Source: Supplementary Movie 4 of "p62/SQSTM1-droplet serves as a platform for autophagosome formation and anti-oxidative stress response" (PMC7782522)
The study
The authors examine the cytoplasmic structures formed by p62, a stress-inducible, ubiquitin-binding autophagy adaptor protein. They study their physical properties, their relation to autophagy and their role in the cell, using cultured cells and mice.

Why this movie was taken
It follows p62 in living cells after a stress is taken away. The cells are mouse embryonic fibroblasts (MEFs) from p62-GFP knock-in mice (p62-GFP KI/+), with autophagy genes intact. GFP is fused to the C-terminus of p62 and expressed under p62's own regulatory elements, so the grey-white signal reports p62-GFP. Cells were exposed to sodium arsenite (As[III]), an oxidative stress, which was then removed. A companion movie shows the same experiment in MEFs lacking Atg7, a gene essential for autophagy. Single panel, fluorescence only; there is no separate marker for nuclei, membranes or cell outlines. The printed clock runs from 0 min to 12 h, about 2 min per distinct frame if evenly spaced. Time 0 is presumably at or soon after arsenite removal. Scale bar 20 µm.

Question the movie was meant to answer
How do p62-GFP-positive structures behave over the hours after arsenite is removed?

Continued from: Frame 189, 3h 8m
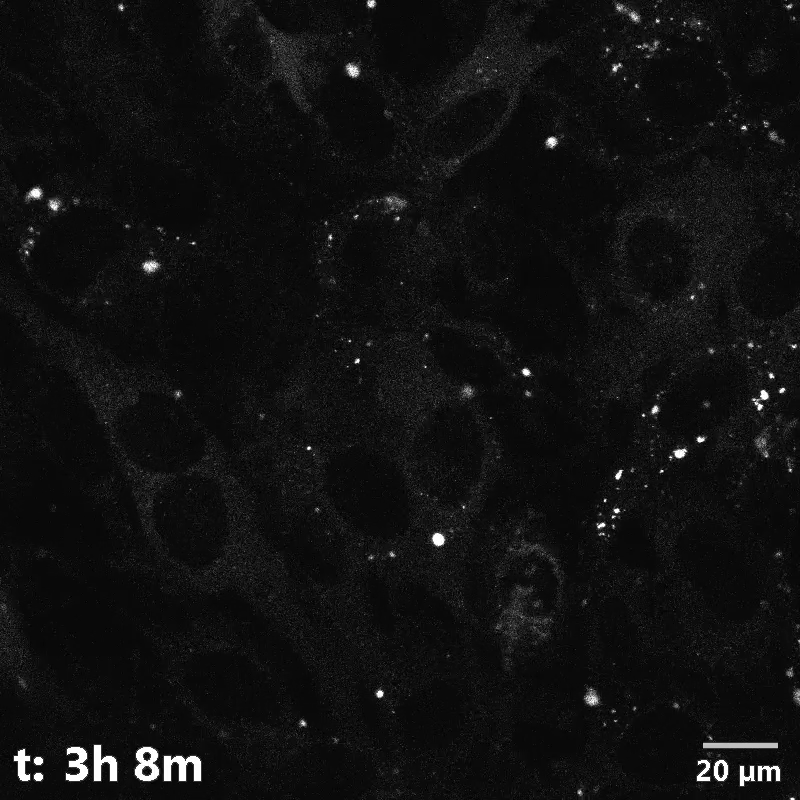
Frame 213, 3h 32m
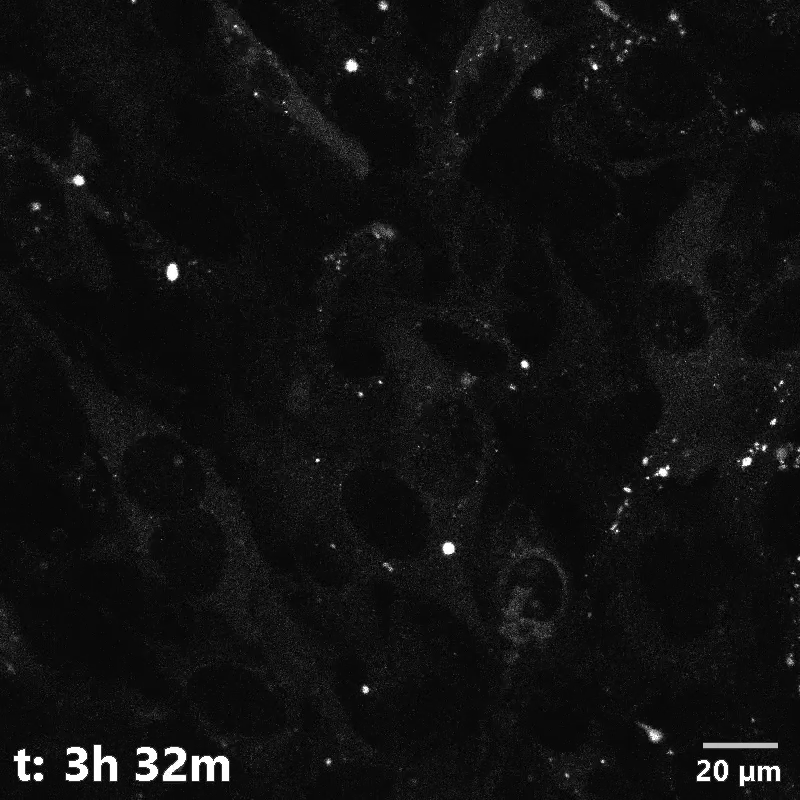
The fibroblasts now keep less than half of their early p62 puncta, and one irregular p62 mass consolidates as the rest decline. Near the upper-left nuclei, a granular oval mass brightens and condenses from about 3 h 8 min into a compact, bright, nearly saturated oval body by 3 h 24 min. Fusion of clustered bodies and recruitment of more p62 would explain this, with some help from refocus.

The comet-shaped body near the scale bar moves about 20 µm steadily over 24 minutes, trailing a tail. A cell rear drawing in along a thin strand would explain both; the tail could be diffuse p62 in that strand or a soft body being stretched.

Another pair meets at 3 h 12 min, parts by 3 h 16 min and ends about 13 µm apart. The two may belong to overlapping cells, where fusion would be impossible, so a close pass without fusion need not mean stiffness.

A p62-diffuse cell advances over or against the puncta-rich fibroblast, whose bodies crowd together while its lower file becomes sparser and dimmer. The original largest body persists but is shrinking slowly, to about 4.4 µm.

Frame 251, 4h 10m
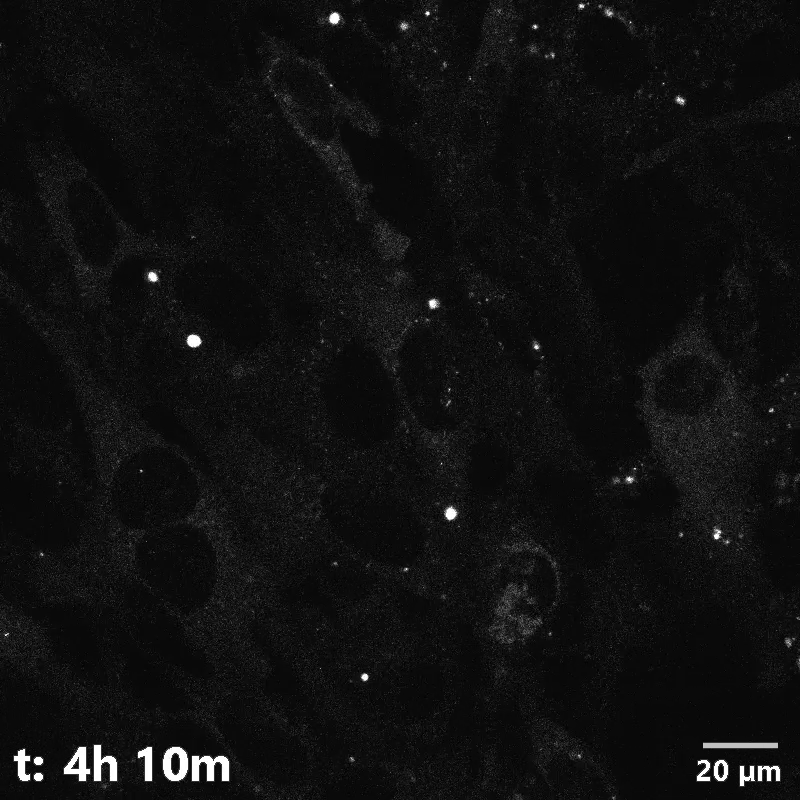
The p62 bodies are in their clearest phase of loss so far: resolvable puncta fall by about a third in 38 minutes, leaving under 30% of the early number. Small and larger bodies decline by similar fractions, so size alone does not decide which survive. In the puncta-rich fibroblast, the lower file is gone by about 3 h 52 min and only a few bodies remain on either side of the advancing p62-diffuse cell. The elongated cell's puncta, still clear at 3 h 52 min, are nearly gone by 4 h 4 min.

Because some bodies stay bright and another cell's perinuclear grains stay visible, a uniform loss of focus or signal explains this poorly. Autophagy is a strong candidate; dissolution, merging or local focus shifts remain possible.

The body that consolidated by 3 h 24 min travels about 19 µm. It goes from oval toward round by 3 h 44 min, is oval along a different axis at 3 h 52 min, then rounds again, through soft deformation or turning of a fixed oval. The original largest body, a different one, remains near the grainy perinuclear cell.

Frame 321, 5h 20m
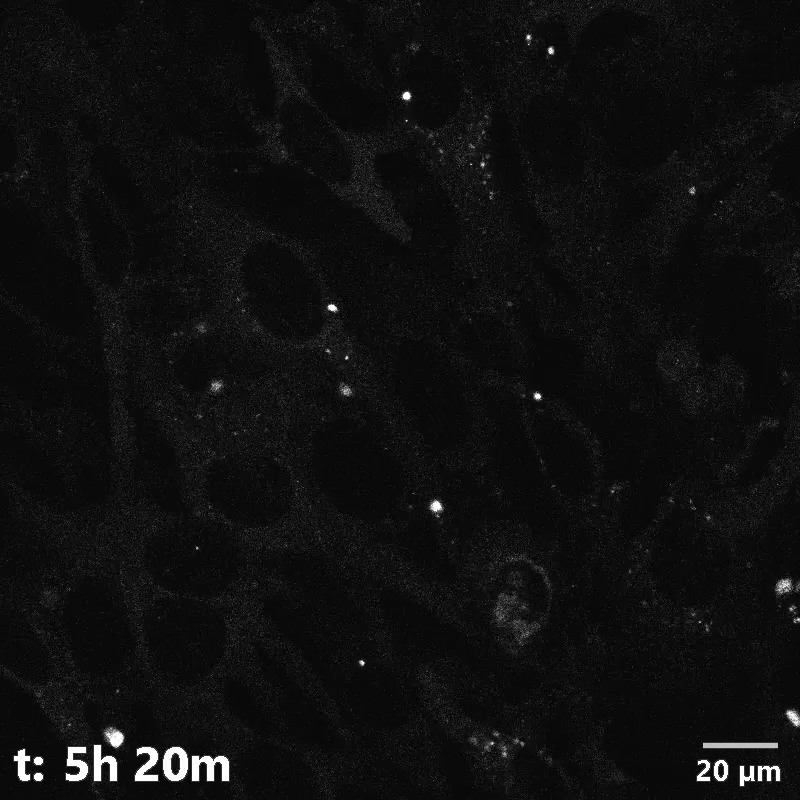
The fibroblasts have now lost more than four fifths of their early p62 puncta. A few compact bodies remain, and the original largest, near the grainy perinuclear cell, stays bright but has narrowed from about 5 to 4 µm.

The p62-diffuse cell that had advanced loses its nuclear shadow between 4 h 10 min and 4 h 16 min and rounds up. Fine puncta appear all through it around 4 h 22–4 h 34 min before it shrinks and dims; by 5 h 18 min hazy lobes lie in its place. Entry into mitosis with nuclear envelope breakdown would fit, as would a cell rising out of focus or dying.

Two large bodies flanking one nucleus fade: the smaller dims progressively from about 4 h 32 min, while the larger stays bright until about 5 h and is blurred and dim by 5 h 8 min. The nucleus between them also shrinks in outline, suggesting a shift in depth rather than removal. Separately, a hazy body that lay over a central nuclear shadow slides off its lower rim and becomes compact and bright from 5 h 12 min.

A tiny punctum keeps within another nuclear shadow as that nucleus moves about 20 µm, fitting p62 inside or attached to the nucleus.

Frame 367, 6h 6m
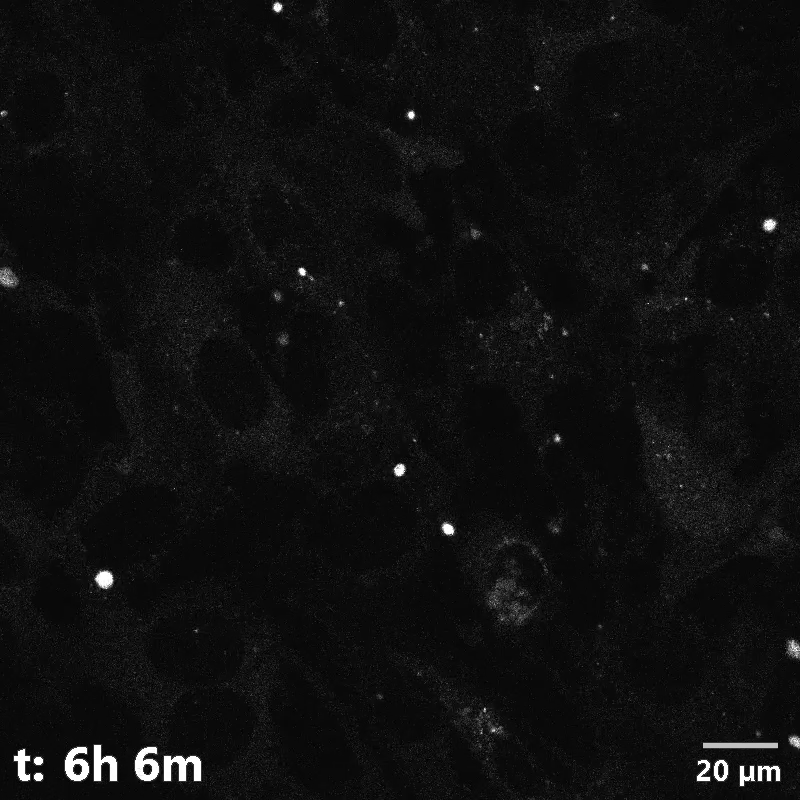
The p62 bodies are now sparse, and cells carry those that remain over long distances. The two bodies that faded beside one nucleus stay hazy while they move more than 20 µm with that nucleus, so they have not been destroyed; they are probably out of the sharpest plane. The other body, which became bright beside the central nuclei at about 5 h 12 min, moves about 25 µm and stays compact.

A different large body came into view from the lower edge at about 5 h 16 min and is now the largest in the field. It travels about 40 µm past the lower-left nuclei, fast until about 5 h 36 min and then slower, changing from oval to nearly round. A soft condensate relaxing as strain eases would do this, but so would tighter packing or turning. Its arrival raises the local p62 signal without any new condensation.

Meanwhile, a neighbouring nucleus moves about 22 µm the opposite way with its tiny punctum still inside its shadow, strengthening the case for nuclear or nucleus-attached p62. The hazy remains of the rounded p62-diffuse cell spread out again, possibly as daughters.

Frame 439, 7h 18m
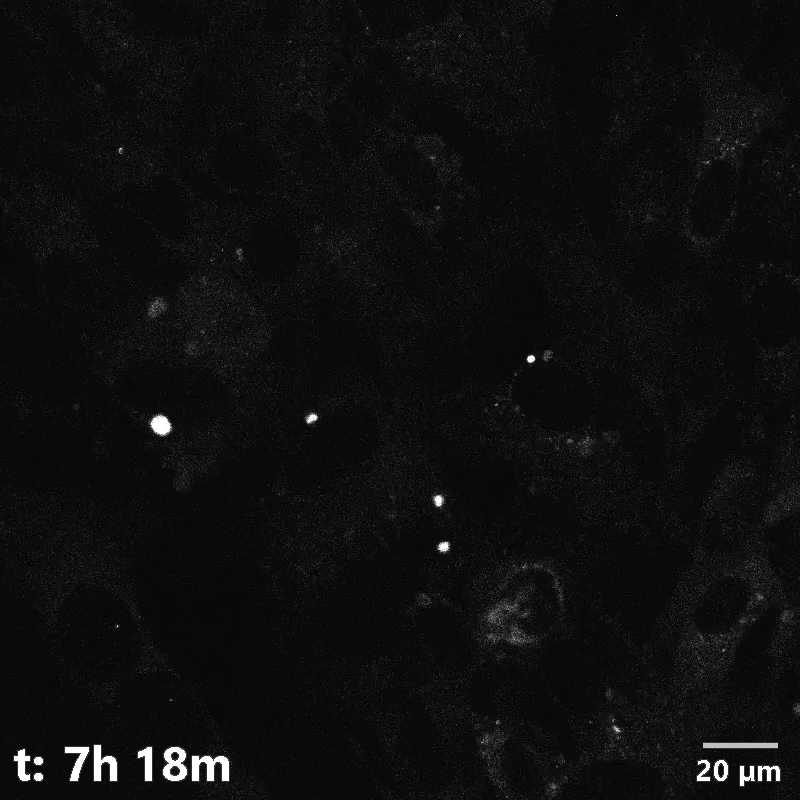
The brightest p62 bodies endure past seven hours, and two that had seemed lost return and join. The smaller of the two hazy bodies beside one nucleus becomes compact and bright by about 6 h 20–6 h 30 min, so its fading was probably a shift in depth. The hazy larger one closes on it, brightens on contact at 6 h 38 min, and the two travel about 16 µm together, still two-lobed at 7 h 18 min. Slow partial coalescence or sticking both fit. Nearby, the original largest body and another approach from about 20 to 9 µm, swing past each other and separate, probably in sliding neighbouring cells.

The newly arrived body, now the largest, rides about 44 µm without visible loss, whereas the original largest has narrowed to under 4 µm. Puncta elsewhere are down to a small fraction of the early number. Several bodies leave the field, so counts overstate clearance somewhat.

One p62-diffuse cell loses its nuclear shadow between 6 h 48 min and 6 h 54 min and then contracts to a rounder outline, possibly entering mitosis with nuclear envelope breakdown, or shifting in depth.

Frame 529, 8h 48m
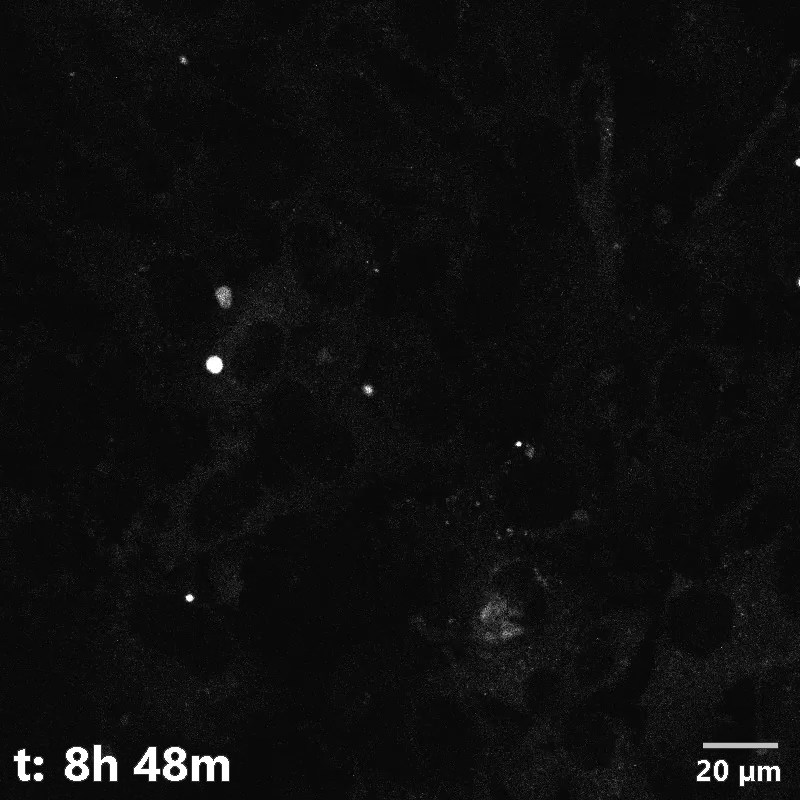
Few p62 bodies remain near nine hours, about a tenth of the early number, and the two-lobed one gives evidence of slow coalescence. It loses its lobes by about 7 h 36–7 h 48 min and is small and round at 8 h 48 min, having been carried nearly 60 µm. Its signal is about half of what the pair held on joining, so p62 loss or a lobe leaving focus accompanies the rounding. Another bright-and-hazy pair parts to about 10 µm and returns to about 4 µm without joining.

The largest body moves about 20 µm and stays bright, though its outline contracts as it rounds, through a turn or modest p62 loss. Of the two bodies that swung past each other, the original largest dims somewhat near 8 h 40 min and persists. The other stays bright until 8 h 44 min and is gone 2 minutes later. That is too abrupt for gradual degradation and favours a depth shift, although sudden dispersal is not excluded.

The rounded p62-diffuse cell probably did divide: two small nuclear shadows lie side by side in its place by about 8 h 4 min to 8 h 18 min.

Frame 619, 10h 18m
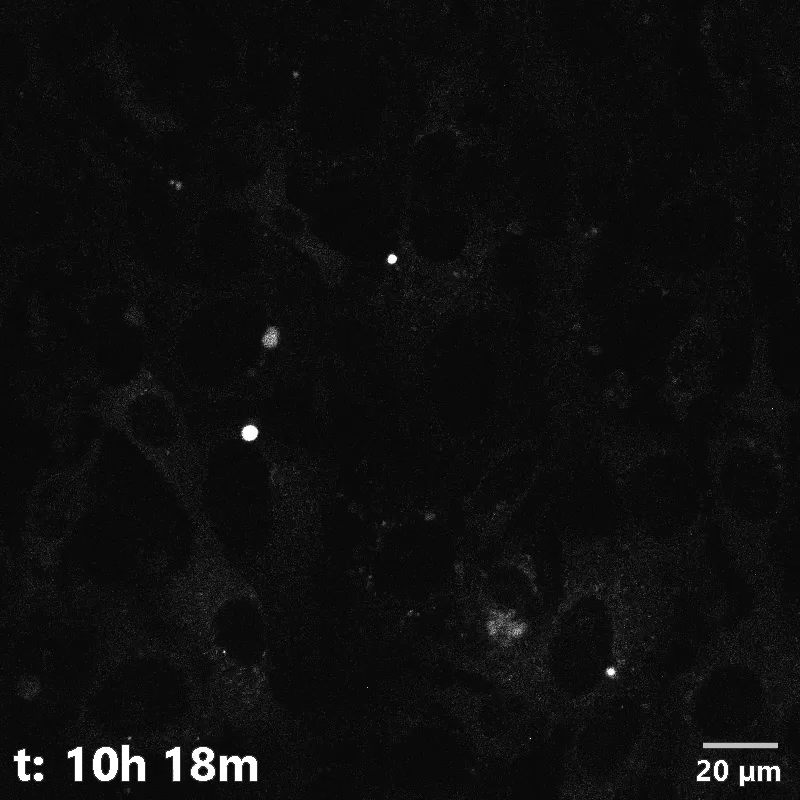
P62 is still leaving the remaining bodies past ten hours, and one small body now shows the clearest gradual loss. The small bright member of the bright-and-hazy pair keeps its signal until about 9 h 24 min, then shrinks and dims stepwise and is gone by about 10 h. Its hazy partner, less than 15 µm away, keeps its signal throughout, so a general focus shift explains this poorly. Autophagic removal or shrinkage by dissolution would fit. By contrast, the rounded body that had formed from the two-lobed one disappears near the lower-left cells between 8 h 56 min and 8 h 58 min, too abruptly to assign to degradation.

The body that was largest at the start is carried about 35 µm, dims between about 9 h 28 min and 9 h 54 min and is compact and bright again by 10 h, so dimming alone can be reversible. It comes back at about 3 µm across, against about 5 µm in the first two hours, so it has lost p62 over the longer term.

The present largest body moves fast at first, then slowly, and stays nearly unchanged in size. A body entering from outside the field slows beside a nucleus.

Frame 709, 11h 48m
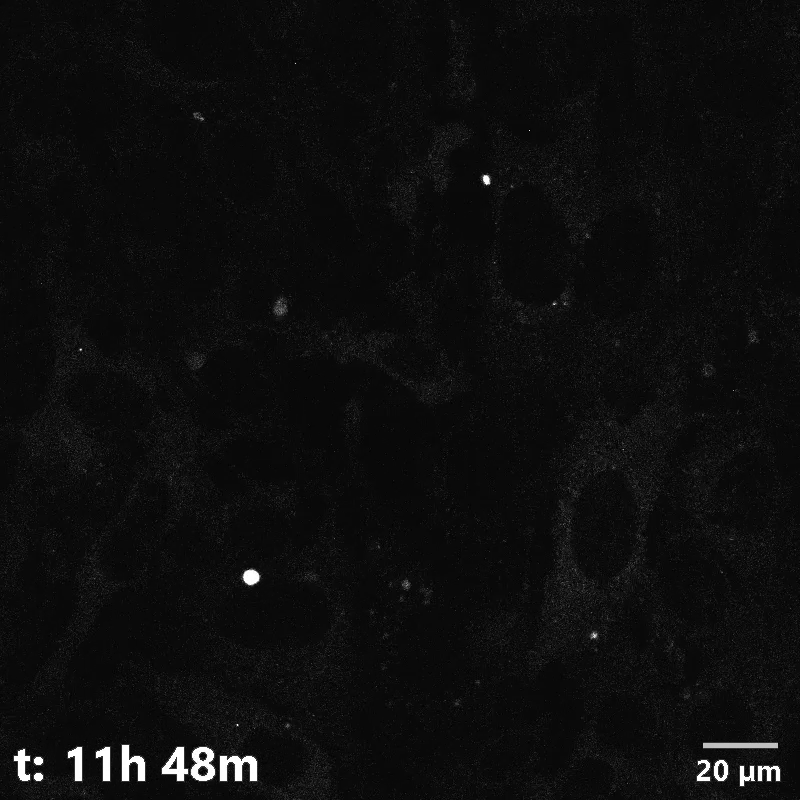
The present largest p62 body still resists clearance near 12 hours, while only about a dozen bodies remain in view. It moves about 6 µm by 10 h 48 min, then about 32 µm at a steady pace, staying round, about 5 µm across. It may be too large or stable for autophagy to remove in this time, or p62 supply could offset loss. It entered the field at about 5 h 16 min, so its earlier history is unknown. The original largest body, now about 3 µm, is carried along near another nucleus with little further change.

The grainy perinuclear mass, persistent until now, shrinks and fades between 10 h 18 min and 11 h 4 min. Autophagic or lysosomal removal is possible, but its neighbouring nuclear shadow also vanishes, favouring a cell leaving focus. A hazy oval body is missing at 11 h 4 min and 11 h 18 min, then one like it is visible at 11 h 32 min, again fitting a depth shift.

Another body stays in the cytoplasm while its nucleus advances about 33 µm, so it was resting at the nuclear rim rather than fixed to it. It dims, perhaps by p62 loss or defocus.

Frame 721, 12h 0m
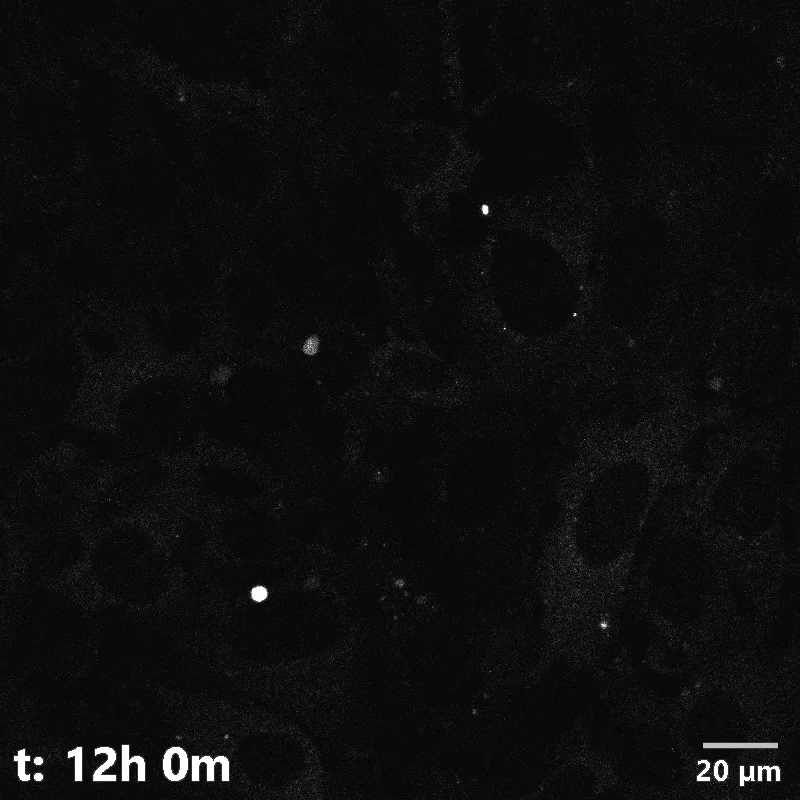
The fibroblasts end the 12 hours with about 5% of their early p62 puncta and a tenth of the signal those bodies held. The last interval itself is quiet: the present largest body moves about 5 µm and stays round, as surface tension would keep a liquid-like condensate. Its display is saturated, so modest p62 loss could be hidden.

The body that was largest at the start travels about 8 µm beside another nucleus. Only about 3 µm across, it shows that a large body can lose p62 slowly over many hours without being engulfed at once; piecemeal autophagy, exchange with the shrinking diffuse pool or turnover of its ubiquitinated cargo could do it. The hazy oval body moves about 13 µm and becomes brighter and better defined, through refocus or p62 gain.

In the companion movie of Atg7-deficient cells, p62 in bodies instead rises about threefold over the first hours, and large round bodies and many small ones remain at 12 hours. Autophagy is therefore the most likely main route of loss here, although each movie is one field and the late decline in the deficient cells shows that other routes exist.

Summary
P62 chains and ubiquitinated cargo condense into bodies that share the cytoplasm with a diffuse p62 pool; synthesis, condensation, dissolution and autophagy together set how much remains. At time 0 the fibroblasts held many small puncta, often around nuclei, plus a few compact bodies up to about 5 µm across. The number held steady, and the signal in bodies rose slightly, for about 50 minutes. Puncta then declined in every part of the field: a quarter were gone by about 1h 45m, half by about 3h 10m, more than four fifths by 5h 20m and about 95% by 12h. Cell movement carried and rearranged the rest; some clusters opened, some touching pairs parted and a few joined. The body that was largest at the start can be followed to the end and narrows from about 5 to 3 µm. The largest body at 12h is a different one, which entered the field at about 5h 16m and stayed near 5 µm. The diffuse pool also became fainter after about 6h.

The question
Largely answered for this field. After arsenite removal, p62-GFP structures persist for about an hour and are then lost progressively over hours; 0m, 1h 24m, 2h 44m, 4h 10m, 6h 6m and 12h 0m show this in sequence. Small and larger bodies declined alike, and the few survivors were compact and mostly round. In the Atg7-deficient companion, p62 in bodies rose about threefold over the first hours and many bodies, some large and round, remained at 12 h. Autophagy is therefore the most likely main route of loss, and bleaching alone is an unlikely cause. The movie does not show bodies being engulfed, and each genotype is one field. Dissolution, merging, cell traffic and depth shifts also contribute: several faded bodies returned, and the deficient cells lost about a third of their peak p62 body signal late on. An LC3 or lysosome marker would show the route directly.

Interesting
1. Touching bodies had different fates. One pair overlapped and parted unchanged (1h 8m–1h 38m). Another parted, touched again and left with unequal shares but nearly the same total (2h 10m–2h 16m). Three pairs became one compact body over roughly 20–70 minutes (20m–52m; 1h 28m–1h 52m; 6h 38m–7h 48m). Viscous, gel-like condensates that fuse slowly would fit, with membranes or different depths explaining failures. Confidence is moderate. Photobleaching recovery with z-stacks and a membrane marker would test it.

2. The original largest body shrank slowly while the later one barely did. Piecemeal autophagy, dissolution or cargo turnover could explain the first; larger size, greater stability or greater p62 supply the second. Confidence is high in the shrinkage and low in its cause. Tracking bodies in z-stacks with an LC3 marker would test it.

3. A tiny punctum stayed within a moving nuclear shadow for about 20 µm, and one did so again for about 22 µm (seen at 6h 6m). It could be nuclear p62, perhaps near PML bodies, or p62 attached to the envelope. Confidence is moderate that it travels with the nucleus and low that it is inside. A DNA and lamin label in z-stacks would decide.

4. Neighbouring fibroblasts differed strongly: some were rich in puncta, others mainly diffuse. They may differ in damage load, p62 level or recovery. Confidence is high in the difference and low in its cause. Following single cells with ubiquitin and NRF2 reporters from before arsenite would test it.

